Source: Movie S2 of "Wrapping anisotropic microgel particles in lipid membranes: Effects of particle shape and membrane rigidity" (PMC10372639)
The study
The authors mix soft core-shell microgel particles of different shapes with giant unilamellar vesicles (GUVs) of different lipid compositions, and use confocal microscopy and theory to study how particle shape and membrane properties affect their interaction. There are no living cells.

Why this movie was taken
It is one of three time-resolved recordings (Movies S1 to S3) of MG2 particles with GUVs made of the lipid DOPC. MG2 are ellipsoids with a long-to-short axis ratio of about 2, made by stretching spherical microgels. Green is Alexa 488 on the microgels; red is the rhodamine-labelled lipid in the vesicle membrane. Single panel. Images were taken on a Nikon A1 confocal with a 100x objective as z-stacks (1 µm steps, 16 µm range), each position every 11.9 s, then deconvolved. Whether a frame is one plane or a projection is not stated. The printed clock reads 00:00:00 in the first frame and 00:00:12 in the last usable one. No scale bar is visible.

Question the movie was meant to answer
How do the position and orientation of the ellipsoidal particles relative to the vesicle membrane behave over time?

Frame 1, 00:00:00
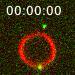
This is a cell-free model of particle uptake: a giant vesicle bounded by a DOPC bilayer and MG2 microgels, soft ellipsoidal polymer particles about twice as long as wide. DOPC bilayers are fluid at room temperature, so a bound particle can slide and turn along the surface. Wrapping is a trade between adhesion, which gains energy as contact area grows, and the cost of bending the membrane and drawing on its spare area. On an ellipsoid the tightly curved tips cost more to wrap than the flatter flanks, so theory for such shapes expects orientation to depend on how far wrapping has gone: parallel to the membrane when shallow, perpendicular when deep [PMC9933614]. The movie asks where the particles sit and which way they point over time.

At the start, one microgel is probably attached: its Alexa 488 signal overlaps the rhodamine-lipid signal at the outer side of the vesicle contour, as expected for binding from outside with little wrapping. A second lies beyond the opposite side of the vesicle, with a clear gap. It carries only a faint lipid-channel signal, about 0.3 of its Alexa 488 signal against about 1.0 at the attached particle, so it appears unbound; the faint part is probably dye or image crosstalk. The vesicle is closed and nearly round, with no large deformation at the attached particle. The dimmer membrane arcs may reflect dye orientation relative to the laser polarisation rather than missing lipid. Each particle is little more than a blurred spot, so neither its long axis nor its degree of wrapping can be read yet.

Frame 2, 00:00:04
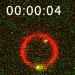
The particle still on the membrane stays bound, and its Alexa 488 signal is now brighter and broader along the vesicle contour. That would fit an ellipsoid lying flank-on, its long axis roughly tangent to the bilayer, which gives a large contact area for little bending. A focus change, motion during the scan or a second particle could also broaden it. The vesicle has drifted slightly while this particle has not followed exactly, so it may have slid a little along the fluid DOPC surface.

The outer particle is gone from its old position, and a spot carrying both microgel and lipid signal now lies just inside the contour on that side. It may be the same particle, bound and wrapped into an inward bud, but no approach or engulfment was seen. It could equally be another particle on membrane above or below the equator. The vesicle remains closed and round, so any wrapping has not visibly strained it.

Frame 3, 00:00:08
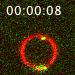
Both microgel signals remain with the DOPC vesicle, and the upper particle now looks membrane-bound. Its Alexa 488 and lipid signals still coincide, but the spot has moved from just inside the contour onto its inner edge. A particle diffusing over the fluid, curved bilayer from above or below the equator would appear to move outward like this, as would one held in a shallow inward bud. The spot is now brighter and elongated, about 1.5 times as long as wide, so its long axis can be estimated for the first time: it lies nearer to tangent than to perpendicular but still about 30 degrees off the local membrane. The ellipsoid is therefore leaning, not clearly flank-on, and at this resolution its tilt out of the section is unknown.

The opposite microgel signal has spread further along the contour and shifted sideways. It is now more than twice as long as the upper spot and uneven, so the earlier reading of one flank-on ellipsoid is weaker: two neighbouring particles, or one moving during the scan, are at least as likely. Its summed Alexa 488 signal has also grown, as expected if more microgel material has come into the section. The vesicle keeps its size and round shape, so neither contact visibly deforms it overall.

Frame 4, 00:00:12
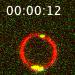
Both microgel signals stay bound to the DOPC vesicle while moving along its bilayer, as expected if particles attach firmly but the fluid lipids let them diffuse sideways. The lower signal has shifted by roughly a tenth of the vesicle's diameter while the vesicle hardly moved, so this is movement relative to the membrane outline. It goes back the opposite way from the previous shift, which fits random sliding better than directed travel, although a change in which part is in focus could add to it. The signal keeps its length but fills in and brightens by about 40 per cent in Alexa 488, and its lipid signal rises to nearly twice that of the adjacent contour. More microgel and membrane have probably come into the section; display saturation prevents reading the lipid rise as a degree of wrapping. Its outline is stepped and tilted about 10 degrees from the local contour, with one half on the contour and the other slightly outside. That favours two neighbouring particles over one scan-smeared ellipsoid. Whether the membrane draws them together cannot be told here.

The upper particle now sits within the contour rather than inside it. That weakens the earlier deep-inward-bud reading and fits a shallowly or partly wrapped particle diffusing into the imaged section. It remains elongated, now only about 15 degrees off the local tangent, so it lies closer to flank-on than before. The change is small: the spot's own axis hardly turned, and part of the better alignment comes from sliding to a new place on the curved membrane. Tilt and wrapping depth are unresolved. The vesicle stays round, and no detachment or engulfment is visible.

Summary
This cell-free model pairs a fluid DOPC vesicle with soft ellipsoidal MG2 microgels. Adhesion favours spreading the bilayer over a particle, while bending cost and the vesicle's limited spare area oppose it. Bound particles should still be able to slide and turn.

At 00:00:00 one microgel overlaps the membrane and another lies outside, separated by a gap. By 00:00:04 the outer spot is gone and a spot with both microgel and lipid signal lies just inside the contour. These may be the same particle, but its path was not seen. This upper particle then moves outward to the contour's inner edge (00:00:08) and into the contour (00:00:12), probably by diffusing along the curved bilayer into the section.

The lower microgel signal broadens at 00:00:04, lengthens unevenly by 00:00:08, then by 00:00:12 shifts back along the contour and brightens. It is probably two neighbouring particles, since its summed signal grows about threefold over the movie. The vesicle stays closed and round. No detachment or completed engulfment is visible.

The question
The movie answers partly. For position, the evidence is fairly good: from 00:00:04 to 00:00:12 microgel signal stays with the vesicle yet moves, and the lower signal shifts one way and then back while the vesicle hardly moves between 00:00:08 and 00:00:12. The particles therefore appear attached but laterally mobile, though focus changes could contribute.

For orientation, the evidence is suggestive but weak. The upper spot is too compact to read at 00:00:00 and 00:00:04; its long axis is about 30 degrees off the local membrane at 00:00:08 and about 15 degrees at 00:00:12. This fits a bound ellipsoid settling towards flank-on, the orientation predicted for shallow wrapping of prolate particles [PMC9933614] and the more strongly bound one for rods on DOPC vesicles [PMC11025115]. Much of the change comes from the particle moving along a curved surface, and rotation itself was not followed. Tilt out of the section is invisible, and the lower signal may be two particles, so its length says little about orientation. Wrapping depth is unresolved, and four frames cannot establish a stable orientation.

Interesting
1. Lower microgels may lie end to end. A compact signal becomes long and stepped (00:00:04 to 00:00:12), but a second particle could simply have moved into the section; no approach was seen. Theory for soft prolate vesicles predicts weak tip-to-tip attraction and side-by-side repulsion when shallowly wrapped, while ellipsoidal microgels on vesicles have been reported at spacings suggesting repulsion [PMC9933614]. Confidence is moderate for two particles and low for attraction. Tracking many pairs in two microgel colours, at different membrane tensions, would test it.

2. Bound microgels may gather extra membrane. Lipid signal at the lower site at 00:00:12 is nearly twice that of the adjacent contour, and roughly equals the Alexa 488 signal there, while the unbound particle at 00:00:00 shows a lipid signal only about 0.3 of its Alexa 488 signal. Bleed-through alone is therefore unlikely to explain it. This could mean partial wrapping, but confidence is low because display saturation and focus matter. Raw intensities, single-dye controls and super-resolution imaging would test it.

3. The upper microgel may have bound within one frame interval, between 00:00:00 and 00:00:04, suggesting little barrier to adhesion. Confidence is low because identity was not followed and focus may have changed; in sister Movie S1 two membrane-associated spots are both missing in the next frame. The stated stack time of 11.9 s also exceeds the clock's 4 s step, so true rates are uncertain. Faster volumetric tracking, or bringing single particles to the membrane with optical tweezers, would test it.

